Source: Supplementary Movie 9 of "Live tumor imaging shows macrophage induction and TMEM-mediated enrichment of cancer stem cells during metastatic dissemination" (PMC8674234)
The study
The authors implant human MDA-MB-231 breast cancer cells in the mammary fat pad of immunodeficient mice and film the living, anaesthetised animals by multiphoton microscopy through a mammary imaging window. They study how tumour cells carrying a stem-cell reporter behave, including how they move.

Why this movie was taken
It is a technical control for the cell-tracking measurements. Left panel, original movie; right panel, the same recording after drift correction with the HyperStackReg plugin. Tumour cells carry tdTomato (red, a volume marker) and the SORE6>GFP reporter (green, switched on by SOX2/OCT4 activity or their paralogs; cells with both can look yellow). Blue is not defined for this movie; extracellular matrix fibres are blue in a related figure, so it is probably those. The printed clock runs from 00:00:00 to 02:16:30 (read as h:min:s), 40 frames, so about 3.5 min apart. No scale bar is visible; the paper quantified drift in 340 x 340 µm fields, but this view may be cropped. The exact host strain is not stated.

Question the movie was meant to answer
How much does the tissue as a whole shift during the recording, with and without the correction, and could this affect measurements of cell movement?

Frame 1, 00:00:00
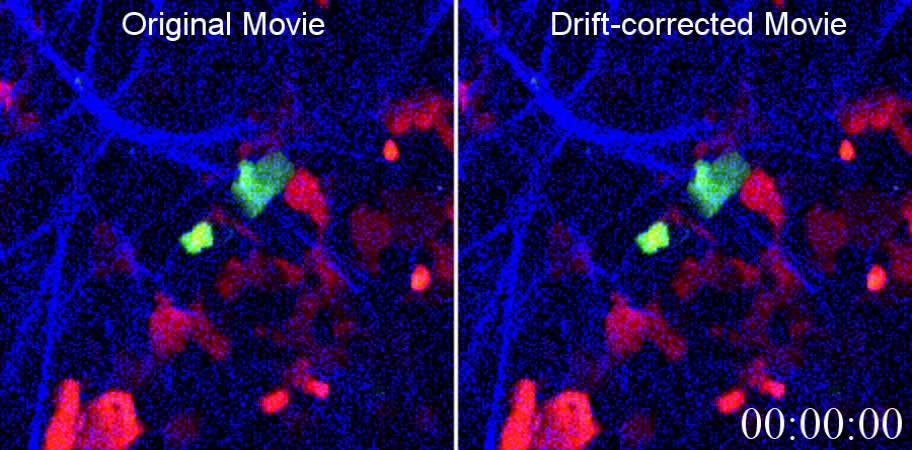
The tumour here is a sparse mixture of human MDA-MB-231 cells in mouse mammary stroma, kept alive by the host's circulation while it is imaged through the window. Most labelled cells carry only visible tdTomato. Two stand out with SORE6>GFP, reporting SOX2/OCT4-type activity: a large, angular cell, or perhaps two touching cells, and a smaller compact one in which strong GFP overlaps tdTomato. The large one shows little tdTomato, so reporter and volume marker clearly vary independently between cells. The faint, blurred tdTomato cells probably lie partly outside the focal plane, and the dark gaps may hold unlabelled host cells, vessels or matrix.

A thick, branching bundle, probably fibrillar collagen, runs toward the large GFP-positive cell, with thinner fibres spreading from it. In other tumours, cells crawl along such fibres by actomyosin contraction and adhesion; a single frame cannot show whether these do.

Breathing, heartbeat and slow tissue relaxation can carry cells and matrix together, mimicking migration. The fibres therefore serve as internal landmarks: shared displacement suggests drift, whereas a cell changing position relative to fibres and neighbours suggests its own movement. At time zero the two panels show the same arrangement, giving the reference for both.

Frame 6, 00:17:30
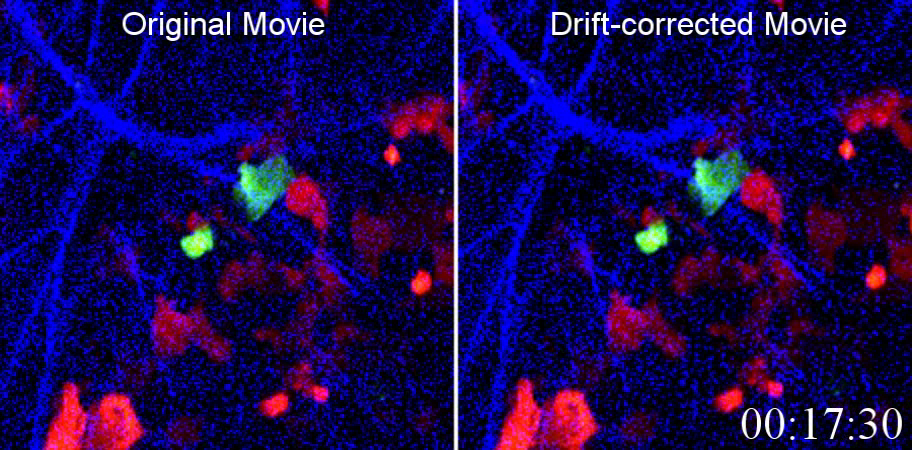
The tissue is carrying its cells and matrix together by a small amount, about a seventh of the small SORE6>GFP cell's width. In the uncorrected recording, the bright compact tdTomato cells and the large GFP-positive cell settle in the same direction, and registration returns them almost to their starting places. That shared displacement fits slow tissue relaxation or residual body motion better than migration. Most cells keep their neighbours and positions along the fibres.

One local change survives correction. A tdTomato-positive, GFP-negative body appears against the small SORE6>GFP cell, barely detectable at about 10 min and distinct by 14 min, while that cell hardly moves. It is probably a neighbouring cell, or part of one, entering the focal plane; a protrusion or shed fragment is also possible. Slight depth drift, which in-plane registration cannot remove, may already contribute: over the same minutes a faint tdTomato cell dims by about a tenth and the fibre branch reaching the large SORE6>GFP cell sharpens.

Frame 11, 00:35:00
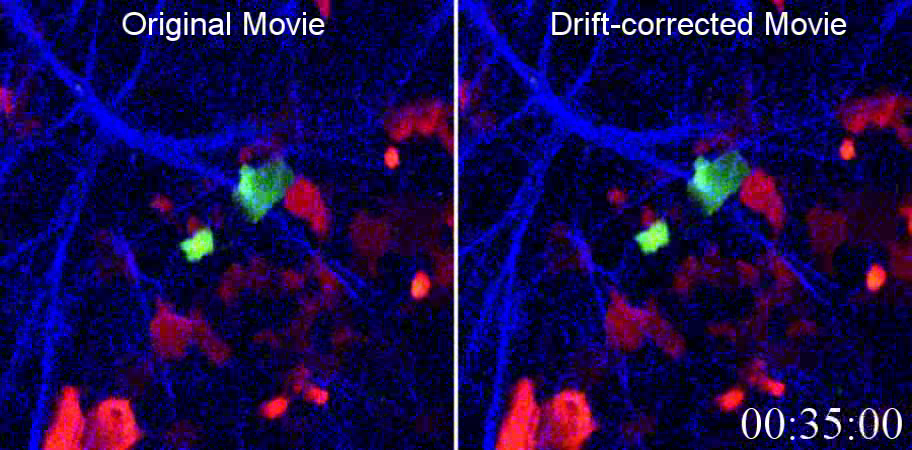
The tissue appears to be shifting slowly in depth while its cells hold their places in the plane. Lateral displacement over this interval is slight even without correction, and the large tdTomato cells and both GFP-positive cells keep their neighbours. The matrix shows the depth change: the fibre branch reaching the large SORE6>GFP cell is sharpest at about 24 min, finer strands emerge below it, and the end of the curved upper branch fades. A thin tdTomato-positive streak between the two GFP-positive cells fades over the same minutes. Fibres would hardly be built or lost this fast, so different layers are probably entering and leaving focus.

A second small tdTomato-positive, GFP-negative body appears near the small SORE6>GFP cell, very faint at 24:30 and distinct by 31:30, separate from the first, which persists. It could be a cell or protrusion moving up into view, or a stationary one brought into focus. Registration cannot undo depth drift, so neither appearance proves migration.

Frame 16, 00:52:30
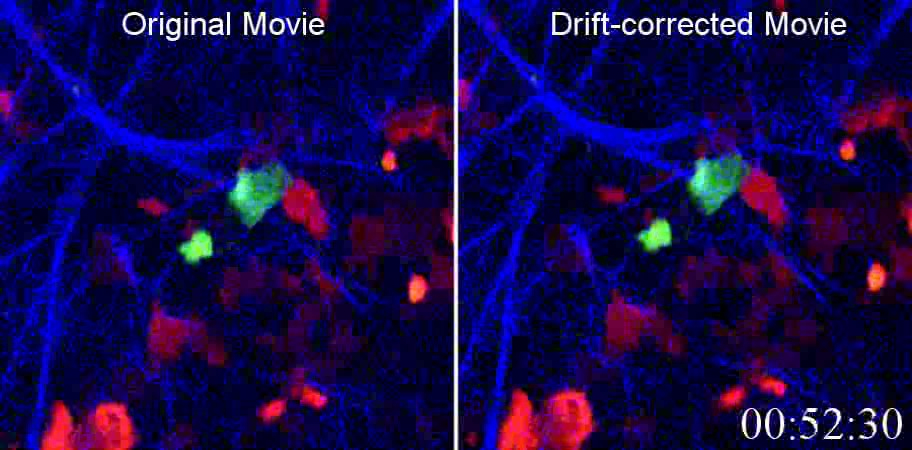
The tissue keeps sliding slowly as one sheet. Without correction, cells and fibres shift together by about a seventh of the small SORE6>GFP cell's width, and the drift, at first parallel to the long fibre beside the two large tdTomato cells, now turns obliquely toward it. Registration cancels nearly all of it.

One of those large cells changes on its own. The taller one, next to the fibre, loses its tip between 38:30 and 42:00, shortening by about a third of a small-cell width while its partner's edge stays put. Retraction of a protrusion is plausible, as is a tilted cell leaving the plane. In the same minutes a bright tdTomato-positive body appears across the fibre at the field edge at 38:30, is largest at 42:00 and is only a small dim spot by 49:00. A motile cell or a change of optical slice could explain it.

The second tdTomato-positive body near the small SORE6>GFP cell, round at 38:30, is drawn out by 42:00 and stays elongated. The first dims against that cell. The compact tdTomato cell farther from the thin fibre has doubled its green signal since 17:30, while other GFP-positive cells have not. Its SORE6 reporter may be rising, but its tdTomato is near saturation, so better focus is not excluded.

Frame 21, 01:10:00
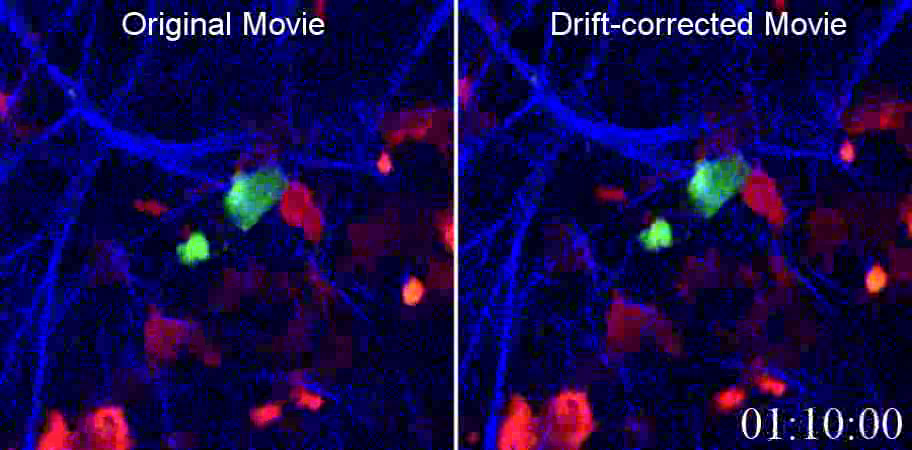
The tissue keeps creeping as a sheet, now more toward the long edge fibre than along it: without correction, fibres and cells shift together by about a fifth of a compact cell's width, and registration returns them almost to place. That gradual, shared movement fits relaxing tissue, and would give even stationary cells a false track that bends as the drift turns.

Within this sheet, most tumour cells stay put. The small SORE6>GFP cell remodels its edge modestly: its side lobe comes to sit lower, as shifting actin-driven protrusions could produce, though a slightly different optical slice could do the same. It also lies slightly nearer the large GFP-positive cell than at 35 min, a separation that uniform sideways drift cannot change. The tdTomato body against it persists, so its earlier dimming was not a loss, and the second body stays elongated without travelling, giving no sign of crawling.

The tall tdTomato cell beside the long fibre keeps shortening slowly while its partner holds its edge, so the earlier loss of its tip continues as a gradual withdrawal, or a gradual exit from the plane. Of the two compact tdTomato cells, the one at the thin fibre's end keeps its shape and weak green signal, while the other rises slightly further in green.

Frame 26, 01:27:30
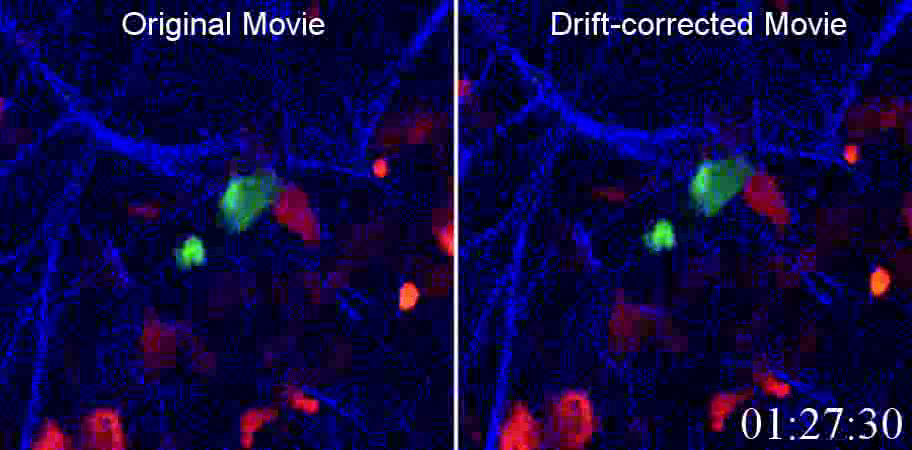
One tumour cell now shows the fastest sign of its own movement. In the small tdTomato-positive pair out in the gap beyond the two large cells, the member nearer those cells is compact at 01:10:00, drawn out by 01:17:00 and curved by about 01:24:00, roughly half again as long. Its far end extends away from its partner, against the slight shift its neighbours make in the corrected view. An actin-driven protrusion is plausible, though a tilted cell entering focus could look similar.

The tissue keeps creeping sideways. From about 01:13 every label weakens, most visibly between 01:20:30 and 01:24:00: fibres, tdTomato cells and the GFP in both SORE6>GFP cells all fade, which suggests a shared loss of excitation or detection. The elongated body and faint tdTomato cells lose more, so depth may also be shifting. The body against the small SORE6>GFP cell disappears, more likely lost to view than dying or departing.

The small SORE6>GFP cell moves a little closer to the large one, its rear edge advancing more than its front. The tall tdTomato cell by the long fibre keeps withdrawing. Registration is less exact here: corrected cells share a small shift opposite to the raw drift, suggesting mild overcorrection. Small corrected displacements therefore still need comparison with neighbours.

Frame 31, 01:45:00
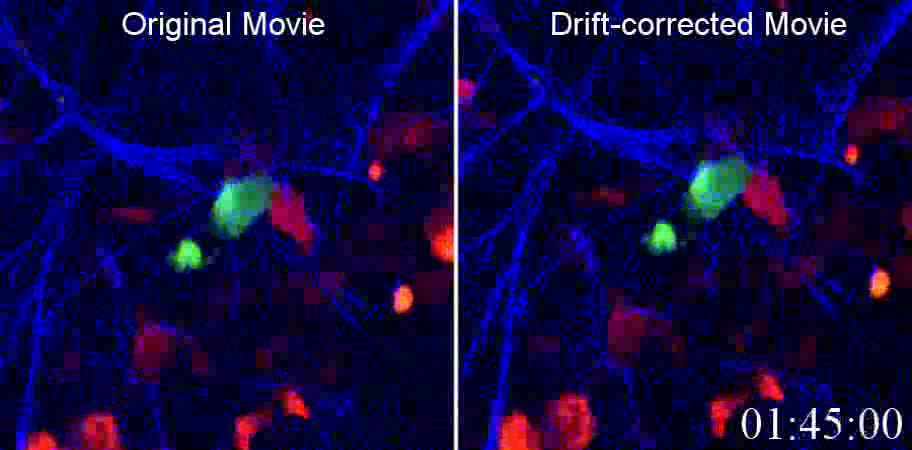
The tumour cells mostly hold their places while the tissue carries them on in the same direction. Without correction, both GFP-positive cells, their tdTomato neighbours and the fibres move together by a fraction of a cell width, and registration now cancels most of it.

The SORE6 reporter has not switched off and on. GFP, tdTomato and fibre signals all fade until 01:38:00, then recover together by 01:41:30, and both fluorophores end brighter than at 01:27:30. Transcription and GFP maturation could not do this in 3.5 min across every structure, so changed illumination or detection is more likely. The body beside the small SORE6>GFP cell does not return, so signal loss alone does not explain its absence. The compact tdTomato cell farther from the thin fibre recovers to a stronger green signal than at 01:10:00, whereas the GFP in both SORE6>GFP cells does not exceed its earlier level.

The small tdTomato-positive pair keeps changing shape. The curved cell keeps its bend as its arm toward the partner dims, and its end now runs off the field, so its full length cannot be judged; the flattened partner swings upright by about a quarter of a right angle. Neither travels far, consistent with local protrusion and retraction, although a shifting optical slice remains possible. The tall cell by the long fibre withdraws further.

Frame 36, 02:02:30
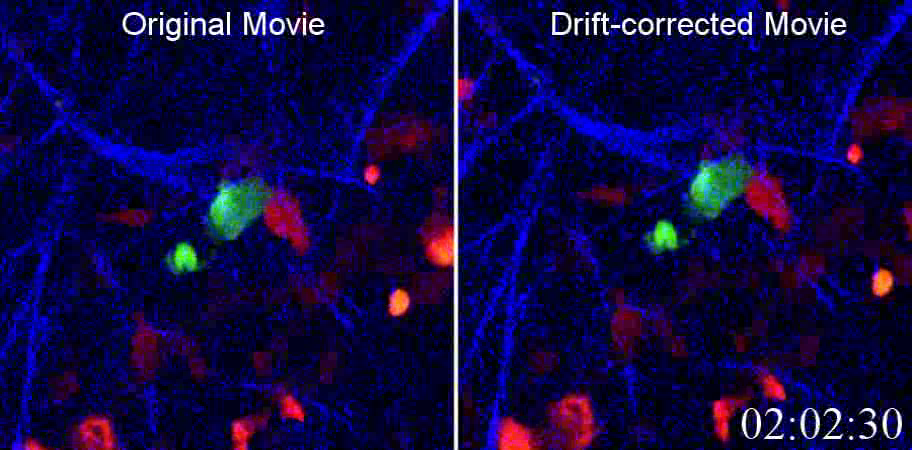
The tissue is still relaxing in the same direction, carrying both GFP-positive cells, their tdTomato neighbours and the fibres a small fraction of a cell width in the uncorrected view. The sheet also carries a bright tdTomato-positive cell further into that view at the field edge, an entry that is not migration. Correction holds the central cells nearly still, yet leaves peripheral tdTomato cells slightly displaced away from them. The corrected tissue is enlarged by about 1.4% relative to the raw view, which itself shows no such spreading, so registration adds it, and small tracks near the edges need caution.

The elongated tdTomato-positive body shows the clearest local change. It lengthens by about a third, mostly near 01:50, as the end away from the small SORE6>GFP cell reaches outward while the near end stays in place. One-ended extension of a protrusion is plausible; a tilted cell coming into the plane could look alike.

The small SORE6>GFP cell keeps its height and its short tail, its basal notch deepens slightly, and its approach to the large cell nearly stops. The compact tdTomato cell at the thin fibre's end shows no lasting change of shape. The small tdTomato pair no longer changes shape much, so its earlier remodelling did not lead to crawling. The tall cell by the long fibre withdraws a little more. GFP in the large cell fades slightly, too little to indicate a change of reporter state.

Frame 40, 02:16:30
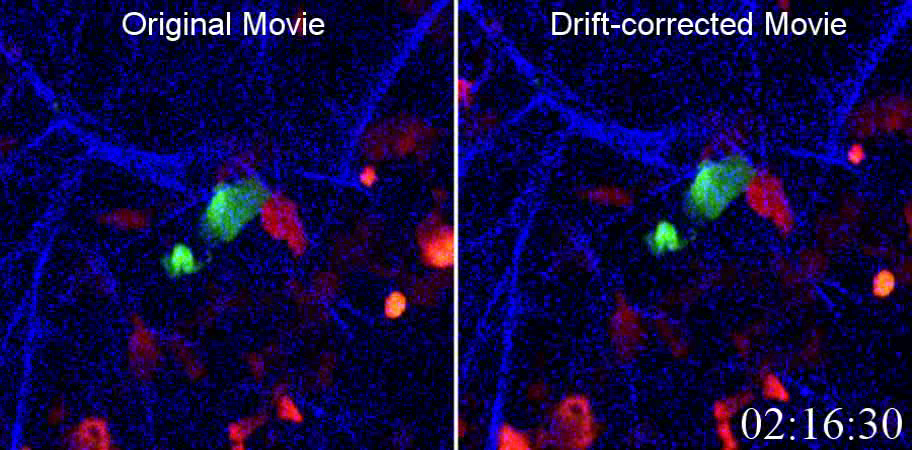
The tissue is still creeping in the same direction at the end, with fibres, GFP-positive cells and tdTomato cells moving together by a small fraction of a cell width. The corrected cells stay nearly in place, and the enlargement behind the peripheral spreading grows only slightly. Compared with the start, the sheet has drifted about one small SORE6>GFP cell width in 2 h 16 min, enough to give a stationary cell a false directional track.

The small SORE6>GFP cell keeps its two basal lobes and changes little in width. Its thin tail, distinct from 02:06:00, curves toward the large GFP-positive cell. It may be a protrusion or a strand now better resolved; a faint curved segment already lay there at the start. Since then this cell has come closer to the large one by about a third of its own width, in both views, though not in the last half hour. The large GFP-positive cell stays among its neighbours, with no sign that its reporter has switched state.

The tall tdTomato cell by the long fibre has withdrawn by slightly more than a small-cell width relative to its partner since the start, and is almost gone from the raw view. Active retraction is possible, but the partner has hollowed and dimmed, so the tissue may be leaving the plane there. No whole cell has clearly crawled away from its neighbours, though this mostly stationary sample cannot test how well correction preserves fast migration.

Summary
Human breast cancer cells sit among probable collagen fibres in living mouse tissue, and the whole tissue creeps slowly. Without correction, displacement is about a quarter of the small SORE6>GFP cell's width by 00:35:00 and one full width by 02:16:30; it begins parallel to the long edge fibre, then turns toward it. Relaxation of the tissue under the window is a likely cause. Changing fibre visibility suggests additional depth drift, and the shared fade from about 01:13 to 01:38:00, recovered by 01:41:30, was probably a signal change.

Against this moving background, cells mostly reshape in place. The small tdTomato-positive pair elongates and bends after 01:10:00, and the elongated body near the small SORE6>GFP cell lengthens at one end. The tall tdTomato cell beside the long fibre withdraws from about 00:42:00, by slightly more than a small-cell width relative to its partner. The small SORE6>GFP cell comes nearer the large GFP-positive cell by about a third of its width, mostly between 00:35:00 and 01:45:00, partly through shape change. In the paper's Movie 1, a SORE6>GFP cell moves nearly one diameter in 74 min. GFP persists in both strongly positive cells. Several faint tdTomato bodies appear or vanish, probably mainly through focus.

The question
The movie answers clearly for sideways drift in this field, but without a scale bar. Comparing 00:00:00 with 02:16:30, fibres and cells move together by about 7% of the view's width in the raw panel. If the view is no wider than the paper's 340 µm fields, that is at most about 25 µm, or 11 µm/h. Slow-locomoting cells in mouse mammary tumours move at 2–15 µm/h and fast ones at 22–250 µm/h (PMC4227649), so uncorrected drift could give stationary cells false tracks and matters most for slow cells. Correction leaves the main fibre junction and large GFP-positive cell nearly in place. It leaves small errors: mild overcorrection near 01:27:30 and a growing enlargement of the corrected view, about 1.6% by the end, which pushes peripheral cells outward. It cannot remove depth drift, and one mostly stationary field cannot show whether fast migration is preserved.

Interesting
1. The small tdTomato-positive pair turns from compact to curved and angular between 01:10:00 and 01:45:00, while the tall cell by the long fibre withdraws. These could be probing of matrix without productive traction, and retraction. Confidence is moderate for the first and low for the second, because a new optical slice could mimic either. Volumetric imaging with an F-actin reporter, with and without actomyosin inhibition, would test this.

2. The compact tdTomato cell farther from the thin fibre more than doubles its green signal, from about 00:20 to the end, while GFP in the two strongly positive cells declines and a similar compact cell stays flat. A rising SORE6 reporter would fit; focus or autofluorescence could too, because its tdTomato is near saturation. The small SORE6>GFP cell loses about half its tdTomato, which bleaching or depth could explain. Confidence in biology is low. Unmerged z-stack intensities, reporter-negative controls and bleaching controls would help.

3. One large tdTomato-positive cell beside the long fibre has a dark centre, a small spot at 00:00:00 that is clear by 01:27:30 and larger at 02:16:30. It could hold a vacuole, an engulfed unlabelled cell or a nucleus with less tdTomato, seen as the slice changes. Confidence is low for the cause; z-stacks with nuclear, membrane and lysosomal labels could distinguish these.

